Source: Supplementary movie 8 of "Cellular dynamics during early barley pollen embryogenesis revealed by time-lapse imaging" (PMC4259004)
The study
The authors culture isolated immature pollen of transgenic barley (winter cultivar Igri) under conditions that support pollen embryogenesis, and follow individual grains by confocal live imaging for up to 15 days. Before imaging, the anthers were kept in mannitol at 25°C and then at 4°C, one day each; the pollen was then isolated and cultured for one more day.

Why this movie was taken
It follows the nuclei of one cultured grain over time, as part of the work on ploidy in these cultures. Left panel: GFP carrying an SV40 nuclear localization signal (green, marks nuclei). Right panel: the same field in differential interference contrast (DIC), acquired synchronously. Parts of neighbouring grains are visible at the edges. Stacks of 9 planes were taken every 3 min; whether every time point is kept in the movie is not stated. No clock or scale bar is visible in the frames supplied; uni-nucleate grains are about 30 µm across.

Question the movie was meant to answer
How do the nuclei in a cultured pollen grain behave over time, and what happens in the rest of the grain meanwhile?

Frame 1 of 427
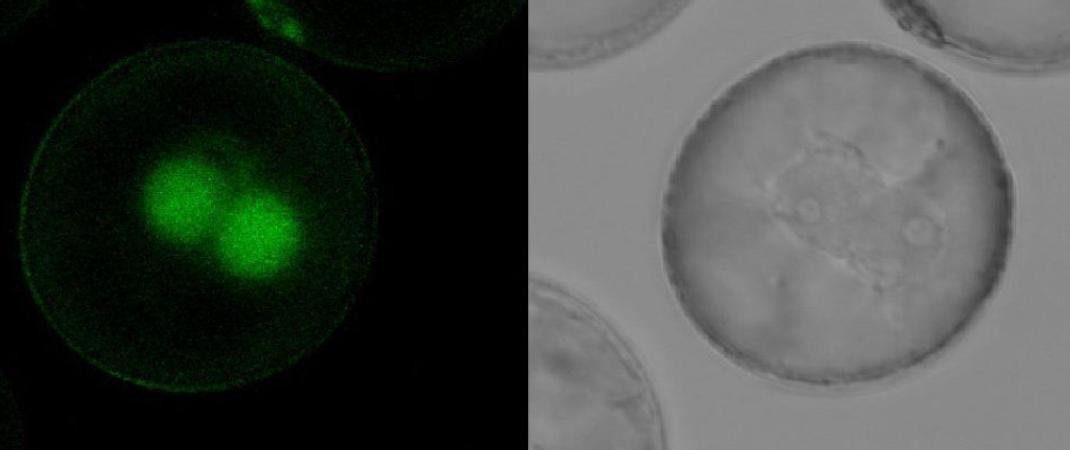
This cultured barley pollen grain holds two nuclei of similar size and GFP brightness in one central island of cytoplasm. Strands cross the surrounding clear, probably vacuolar, space to the periphery, and the pollen wall encloses everything. In normal development, a haploid microspore divides asymmetrically into a large vegetative cell and a small generative cell, which later forms two sperm. Starvation in mannitol and cold can divert the grain into embryogenesis, in which its nuclei divide repeatedly and a haploid embryo can form. Many barley embryos nevertheless become doubled haploids, and in other work this is attributed largely to fusion of nuclei. The movie can test whether two such nuclei stay separate, divide or merge.

Both nuclei look like interphase nuclei: they concentrate NLS-GFP, so their envelopes are closed and importing, and DIC shows one round, nucleolus-like body in each. Only weak signal lies in the cytoplasm beside them; the faint rim is probably wall autofluorescence. Their matching size suggests a symmetric division, though that division happened before filming and a generative nucleus could have enlarged. No wall is evident between them, so they probably share cytoplasm. They abut or overlap in this view, which alone does not show fusion, and brightness does not measure DNA content.

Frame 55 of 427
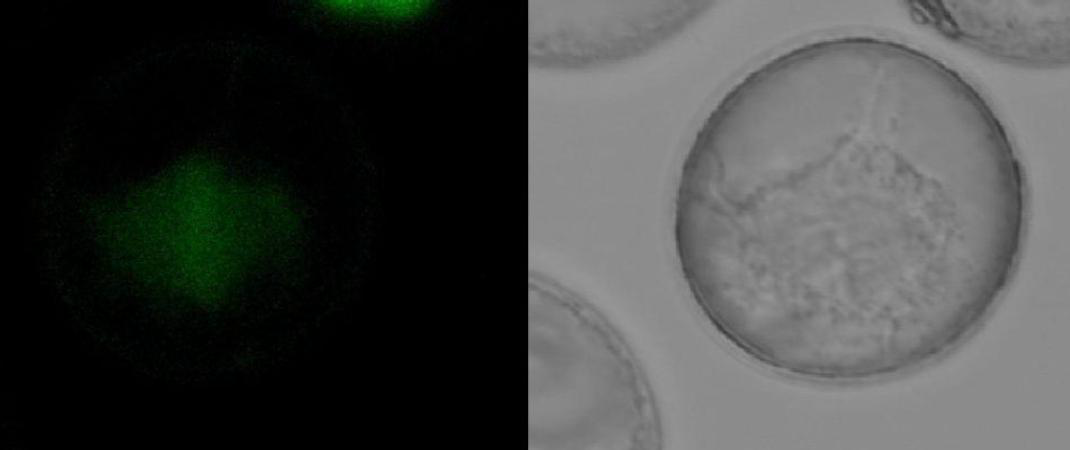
The two nuclei have very probably fused, and the single nucleus they formed has now entered mitosis. They slid into overlap, then gave one round profile only about 1.15 times the diameter of either. It widened to about 1.25 times while its centre dimmed and its total NLS-GFP barely changed, as expected if nuclei stacked along the line of view merged and rounded up; a sphere of doubled volume would be 1.26 times as wide. Two nucleolus-like bodies stayed visible at different focal levels, as might happen if each nucleus brought its own. Just before breakdown they faded, and DIC showed one round nuclear outline, which unfused stacked nuclei would not readily give.

The nucleus then lost its boundary within one or two time points: NLS-GFP now spreads dimly through the cytoplasm, as expected when the envelope breaks down and import stops. The slightly brighter central band may be the spindle region; chromosomes are not labelled. The earlier one-step dimming also hit the pollen wall and a neighbouring grain, so it was an imaging change.

Meanwhile the cytoplasmic island has become larger and more granular, occupying space that was vacuolar. How many nuclei re-form will test the fusion reading.

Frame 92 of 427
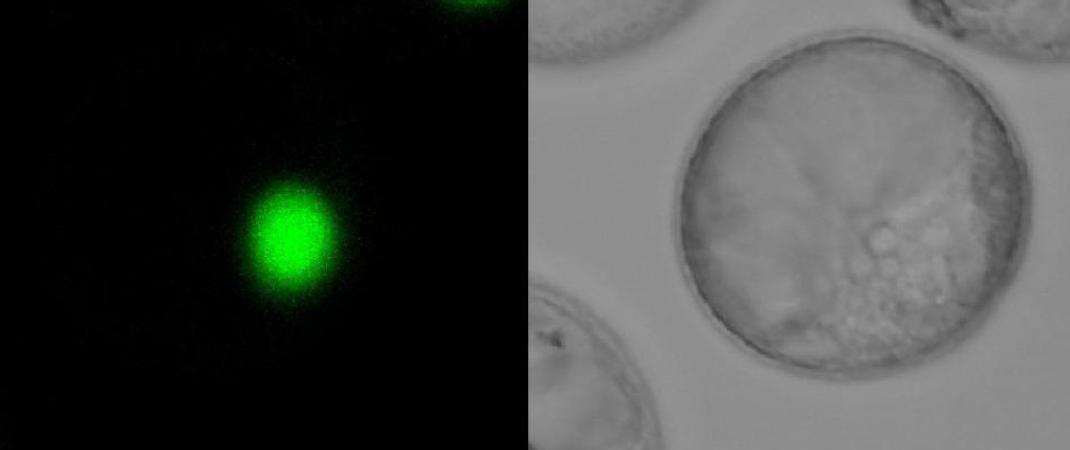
The grain completed mitosis and re-formed two nuclei, which then came back together. NLS-GFP first gathered faintly at two sites either side of the former midzone, then concentrated in two similar, separated nuclei as their envelopes closed and import resumed. Two products rather than four fit a single spindle and support the earlier fusion reading, though two unfused nuclei could have shared a spindle.

No wall is evident between the daughters, and they soon touched, so cytokinesis probably failed or left an incomplete plate. They now appear as one bright profile. It is hardly larger than either daughter, yet it carries nearly the total signal of both, and its core is about 1.6 times as bright as either was. The two nuclei are therefore probably stacked in depth. Extra import is not needed to explain the brighter core, because the total did not rise; a second fusion is possible but unproven.

Meanwhile the compact cytoplasm has loosened and shifted with the nuclei toward one side, leaving more clear space and a cluster of round bodies, probably small vacuoles or plastids.

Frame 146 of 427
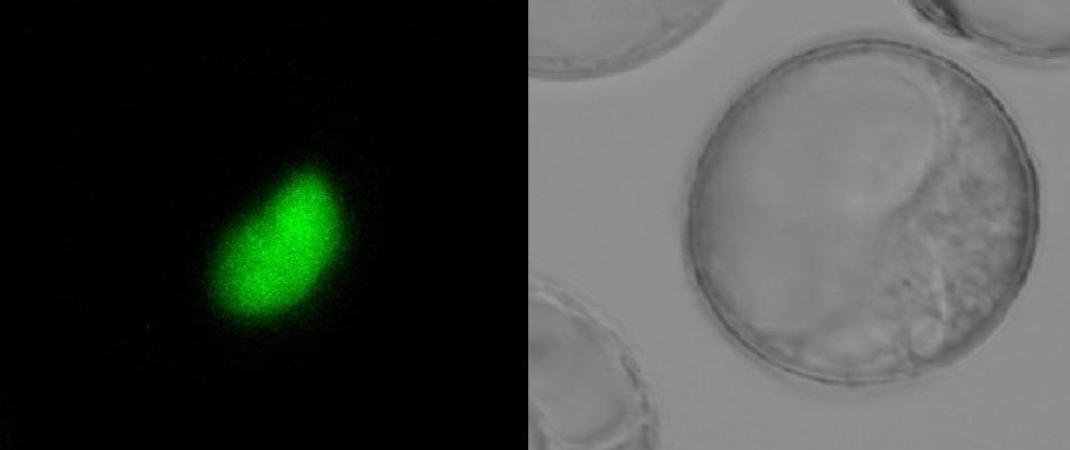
The two daughter nuclei have stayed distinguishable, so the single bright profile in my previous note was mostly two nuclei stacked in depth. As they slid apart, a bright overlap zone with dimmer ends gave way to two lobes side by side, initially unequal in brightness. They remain pressed together, with a persistent shallow notch and no dark gap. A membrane bridge may already join them, or they may only touch and overlap. Strong NLS-GFP retention shows that both remain in interphase, and their total signal has risen by about a third since they came together, consistent with continued synthesis and import.

Meanwhile the clear spaces and strands have given way to what looks like one large vacuole, probably through vacuole fusion and water uptake, with granular cytoplasm pressed into a peripheral cap. The GFP view is offset from the DIC view; once the faint wall outline is matched to the grain, the nuclei lie in this cap, at its inner face, where DIC shows nucleolus-like bodies. Nuclei and cytoplasm therefore moved to the grain's edge together. No dividing wall is evident.

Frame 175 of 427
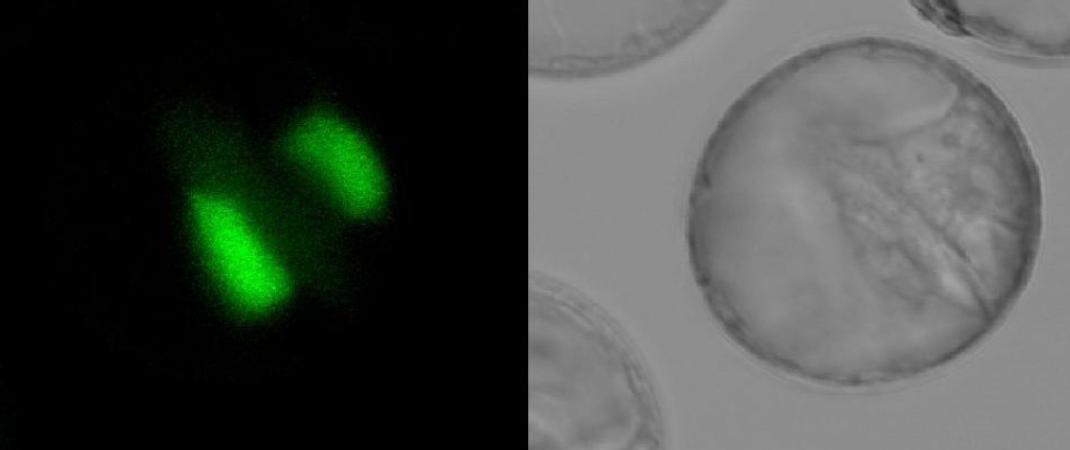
The grain has gone through another mitosis. The paired nuclei swelled while keeping their notch, and in the last frame before breakdown a faint dip still separated two lobes. Both then opened together: NLS-GFP spread through the cytoplasm, and within about four time points faint bands marked two opposite sites. It now fills two elongated, parallel nuclei with a wide gap between them, typical of recently closed telophase plates still resuming import.

Two visible products from two apparent nuclei suggest that their chromosomes entered one common spindle, after fusion or, as the late dip favours, simply because both envelopes opened side by side. Each daughter would then carry the combined set, raising ploidy, though DNA is not measured and a nucleus hidden in depth remains possible.

Cytoplasm has pushed back into part of the vacuolar space. Straight lines now cross it roughly parallel to the nuclei; allowing for the offset between views, they run between the two daughters. One may be a new cell plate, but strands or vacuole edges could look similar.

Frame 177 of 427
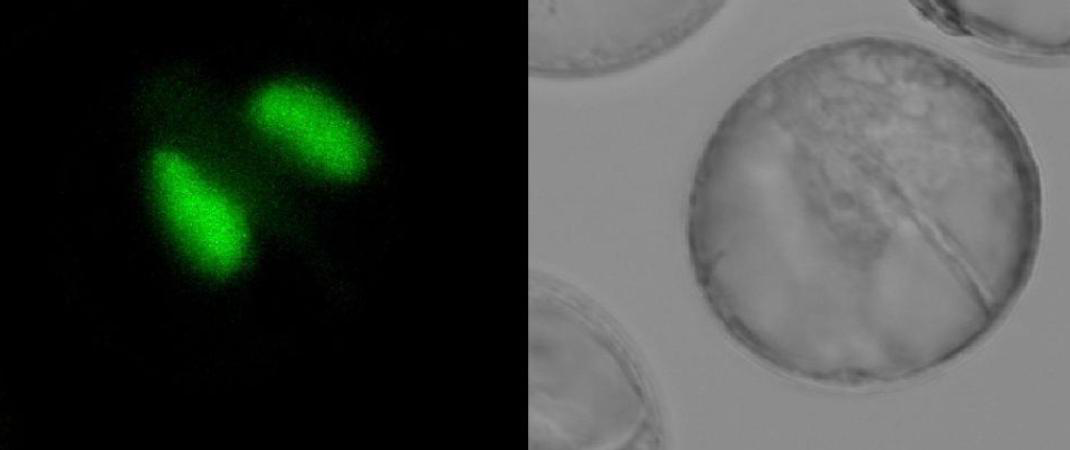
The grain is now very likely completing cytokinesis. The straight line anchored at the pollen wall has held its position and become a clean, double-edged partition while the surrounding cytoplasm moved, so it is better explained as a new cell plate or young wall than as a strand. Allowing for the offset between views, it lies between the two daughter nuclei.

Both nuclei travelled together along this line, away from its anchored end, and granular cytoplasm moved with them. That cytoplasm now fills the former vacuolar space ahead, leaving clear space beside the older part of the line. In other vacuolate plant cells, a phragmoplast attaches on one side and sweeps across; the same process probably operates here, although microtubules are unlabelled. The far end fades into the cytoplasm, so closure is unproven.

The nuclei are becoming plumper and the dimmer one now more nearly matches its sister, consistent with continued import and early interphase expansion. A complete wall would prevent these nuclei from rejoining as the previous pair did.

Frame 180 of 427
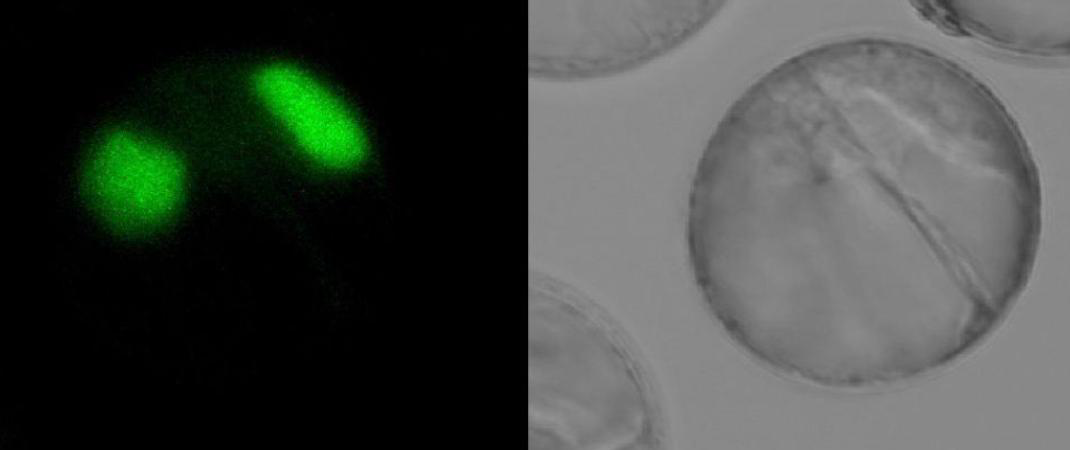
The grain has now probably been divided into two cells of unequal size. The partition has lengthened from its anchored end through the zone where granular cytoplasm hid its tip, and it can be followed almost to the opposite pollen wall. This one-sided advance supports the sweeping phragmoplast proposed earlier. Some cytoplasm still obscures the last stretch, so a small gap cannot be excluded.

As the plate extended, the daughter nuclei moved apart toward opposite outer walls, most of the change coming early and then slowing. Granular cytoplasm withdrew from the plate, and in the smaller cell a clear, probably vacuolar, space opened between the plate and a cytoplasmic cap. Allowing for the offset between views, that cell's nucleus lies in the cap and remains elongated, perhaps pressed by the vacuole. Its sister, in the larger cell, now looks round and slightly dimmer: it may have relaxed into interphase shape, or a flattened nucleus may have turned face-on. Both retain NLS-GFP, so their envelopes are intact.

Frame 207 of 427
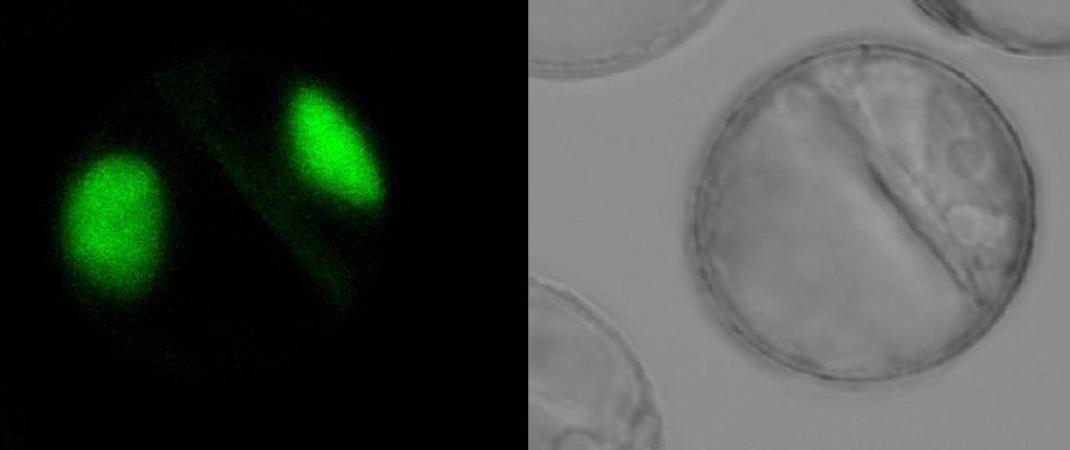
The partition now appears complete and keeps the two daughter nuclei in separate cells. It runs cleanly from wall to wall, and when both nuclei moved back toward it, neither crossed. The retreat in my previous note was therefore temporary.

The larger cell's nucleus swelled and extended a point toward the partition, held that shape, then let go, became oval and moved to the outer wall. Cytoskeletal pulling could draw out such a point, but the straight edge facing the clear region suggests that the large vacuole was also squeezing the nucleus into a wedge of cytoplasm. The smaller cell's nucleus broadened and dimmed, then late on became narrow and bright. It is probably a flattened nucleus turning from face-on to edge-on, rather than one gaining GFP.

Granular cytoplasm refilled the smaller cell's clear space, and small vacuoles and strands have now formed there. Allowing for the offset, a round nucleolus-like body lies at its nucleus. Both nuclei retain NLS-GFP, consistent with interphase.

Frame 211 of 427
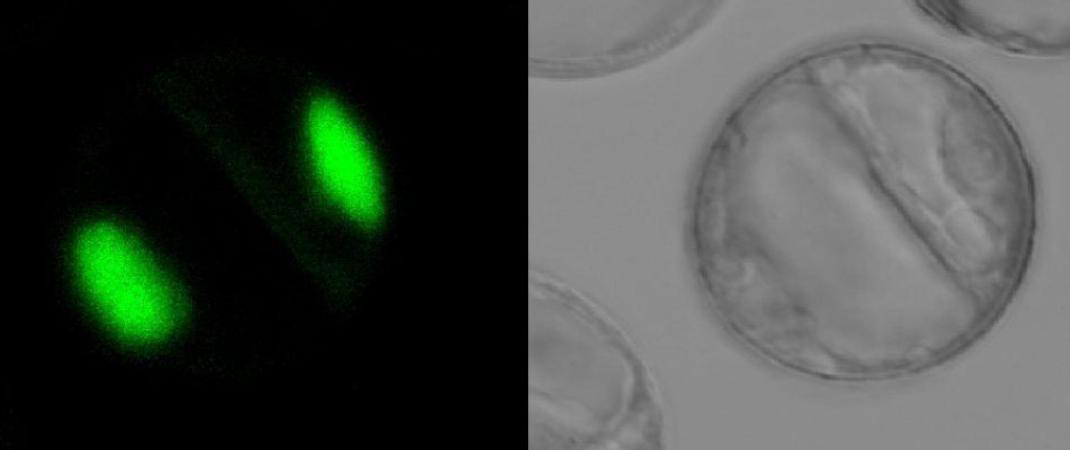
The two cells continue as separate interphase compartments, each moving its nucleus within a layer of cytoplasm against the outer pollen wall. The larger cell's nucleus slid steadily along that wall and tilted to follow its curve. Granular cytoplasm with small clear bodies gathered there too: allowing for the offset between views, it marks the nucleus's new site, so nucleus and cytoplasm probably move together, perhaps driven by actin, while the large vacuole confines them to the periphery.

This nucleus also narrowed and brightened, as its sister did earlier. A flattened nucleus turning edge-on explains both changes better than a sudden gain of GFP, though a shift in depth could contribute.

In the smaller cell, several clear spaces rearranged into one elongated space beside the partition, probably through vacuole fusion or expansion. Its nucleus, with a round nucleolus-like body still visible, became slimmer in the cytoplasm against the outer wall. The partition stayed in place, and neither nucleus shows signs of mitosis.

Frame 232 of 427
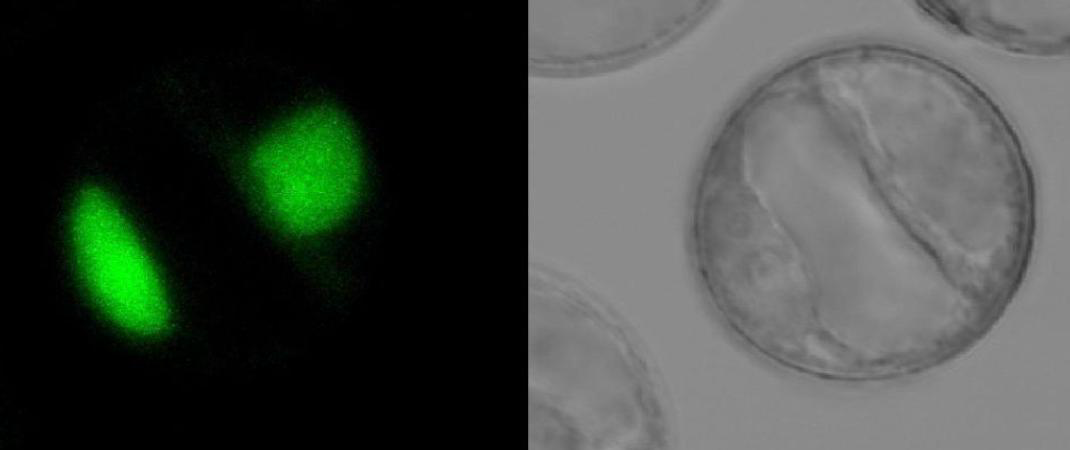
Both cells remain in interphase, and the clearest activity is the turning and reshaping of their nuclei as vacuole and cytoplasm rearrange. The smaller cell's nucleus went quickly from a slim, bright profile against the outer wall to a broad, dim one, then stayed broad. This reverses its earlier change, so it supports a flattened nucleus turning face-on; the cytoplasm does not brighten as it would if the envelope had opened. The nucleus later gained a blunt corner toward the partition, with a straighter edge beside it. Cytoskeletal pulling could draw this out, or surrounding vacuoles could mould it.

At the same time, the clear space in that cell gave way to hazy, granular contents, so vacuole and nucleus probably shifted together.

The larger cell's nucleus slimmed and brightened, then tilted along the outer wall. Cytoplasm there thickened into a cap with a sharp edge against the large vacuole, and round, nucleolus-like bodies became visible within it. The partition still separates the cells, and neither nucleus is dividing.

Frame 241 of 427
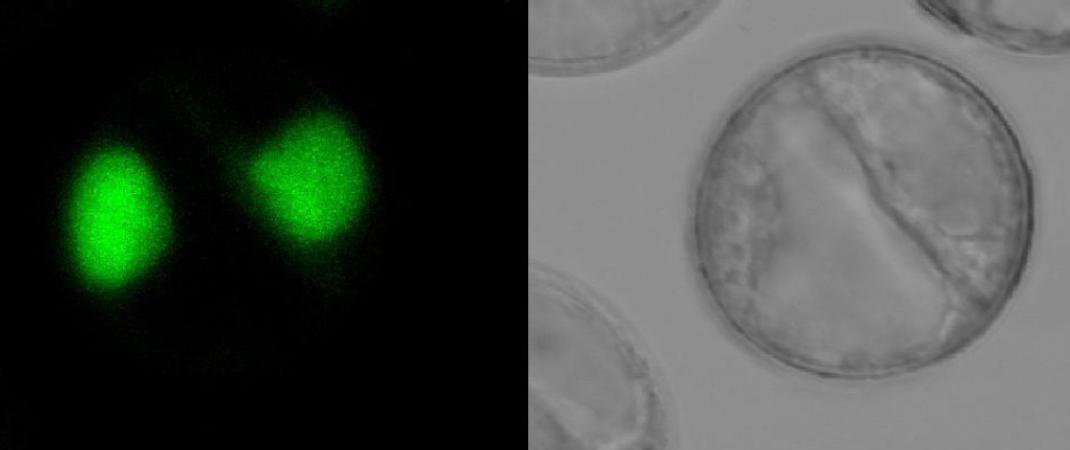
Both cells are still in interphase, and the main change is in the larger cell, whose nucleus travelled along the outer wall and then turned. It first swung parallel to the wall and slid on along its curve, then shortened and brightened. Its cytoplasm gathered around it: allowing for the offset between views, the long cap shrank into a compact bulge with a sharp edge against the large vacuole and a round, nucleolus-like body inside. The nucleus and its cytoplasm therefore move as a unit, probably along actin, although no cytoskeleton is labelled.

Most recently the nucleus broadened and dimmed quickly, especially on its vacuole side, while the bulge lost its smooth edge. It is probably rolling from edge-on toward face-on, partly above or below the vacuole. Its sister did the same earlier, so both nuclei are likely flattened.

The smaller cell's nucleus kept its broad, cornered shape, and a smooth, rounded DIC area matches its position. Small vacuoles and strands reappeared beside it. The partition held.

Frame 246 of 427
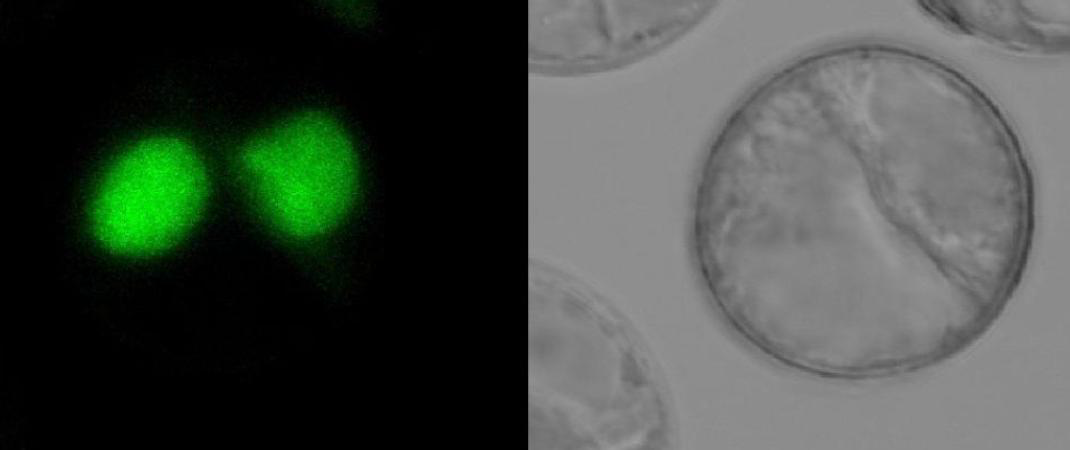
The larger cell has moved its nucleus away from the outer wall toward the partition, in step with a rearrangement of its cytoplasm. The nucleus advanced by about a tenth of the grain's diameter while swinging into a tilted oval. At the same time the granular layer at the outer wall broke up and spread toward one end of the partition, into space that had looked vacuolar. Widening cytoplasm and strands could carry the nucleus inward, probably with actin, although the vacuole could also have shifted in depth.

This nucleus widened only a little and is still brighter than its sister, so the roll toward face-on that I proposed was at most partial.

The smaller cell's nucleus sharpened its corner toward the partition; allowing for the offset, the tip nearly reaches it. Pulling or moulding by vacuoles remain the likely causes. The two nuclei now face each other across a narrow dark gap. The partition persists between them, and sustained NLS-GFP retention indicates interphase, with no sign of fusion or mitosis.

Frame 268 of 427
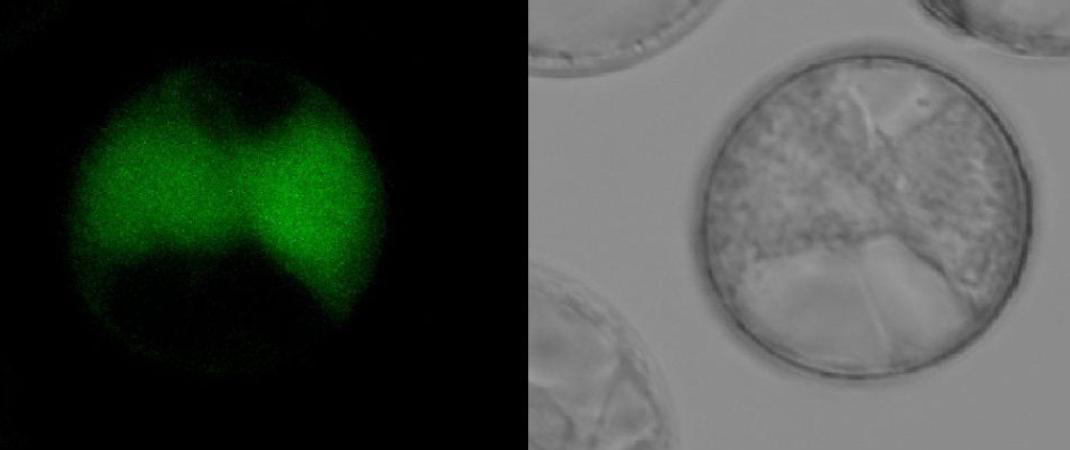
Both cells have entered mitosis almost together. After a long interphase, the larger cell's nucleus lost its boundary first and the smaller cell's followed by the next frame, about 3 min later if no time point is missing. NLS-GFP then spread through both cytoplasms, leaving the vacuoles dark. Envelope breakdown ends nuclear import and releases the reporter; simple dimming would not brighten the cytoplasm. Daughters of one mitosis may have kept common timing, or signals may pass through plasmodesmata; the movie cannot separate these.

Beforehand, the larger cell's nucleus moved up to the partition and flattened against it, while granular cytoplasm gathered into a broad bridge from outer wall to partition. The vacuole was confined to one side, crossed by thin strands. In other vacuolate plant cells, such a bridge positions the nucleus for division, and that is probably its role here. The dark gap persisted until breakdown, so I see no fusion.

Released GFP is brighter in the smaller cell, although the two cells held similar totals beforehand. Less cytoplasm to dilute it could explain this, and so could its later release, which leaves less time to spread. The unequal levels fit a partition that limits mixing. Separate spindles should yield four nuclei.

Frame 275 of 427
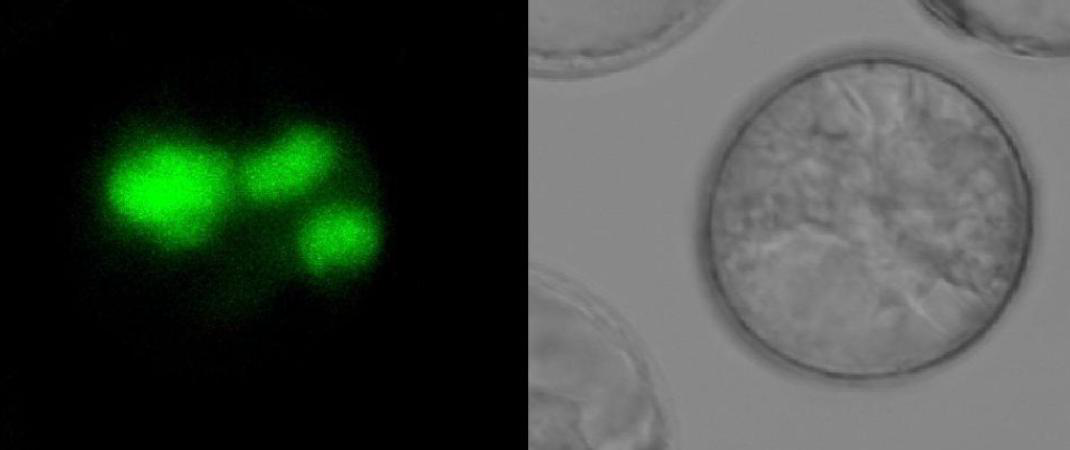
Both cells have left mitosis nearly together. NLS-GFP has drained from the cytoplasm into re-formed nuclei, so envelopes have closed and import has resumed. The smaller cell clearly made two daughters. They appeared as dim ovals, then brightened and sharpened, with a gap of dim cytoplasm between them where a new plate could form, though I see no definite one yet.

The larger cell shows a single broad, very bright profile. It probably contains two daughters stacked in depth because its spindle lay along the line of view: the profile has a bright core, a dimmer margin and now a protruding lobe, much like the earlier overlapping pair. A single nucleus left by failed chromosome separation is still possible, so four nuclei are likely but only three profiles are resolved.

The narrow dark gap between the two cells persists, giving no sign of fusion across the partition. Meanwhile granular cytoplasm and strands have spread into the large vacuole's space, as happened after the previous mitosis, and parts of the old partition are now harder to follow.

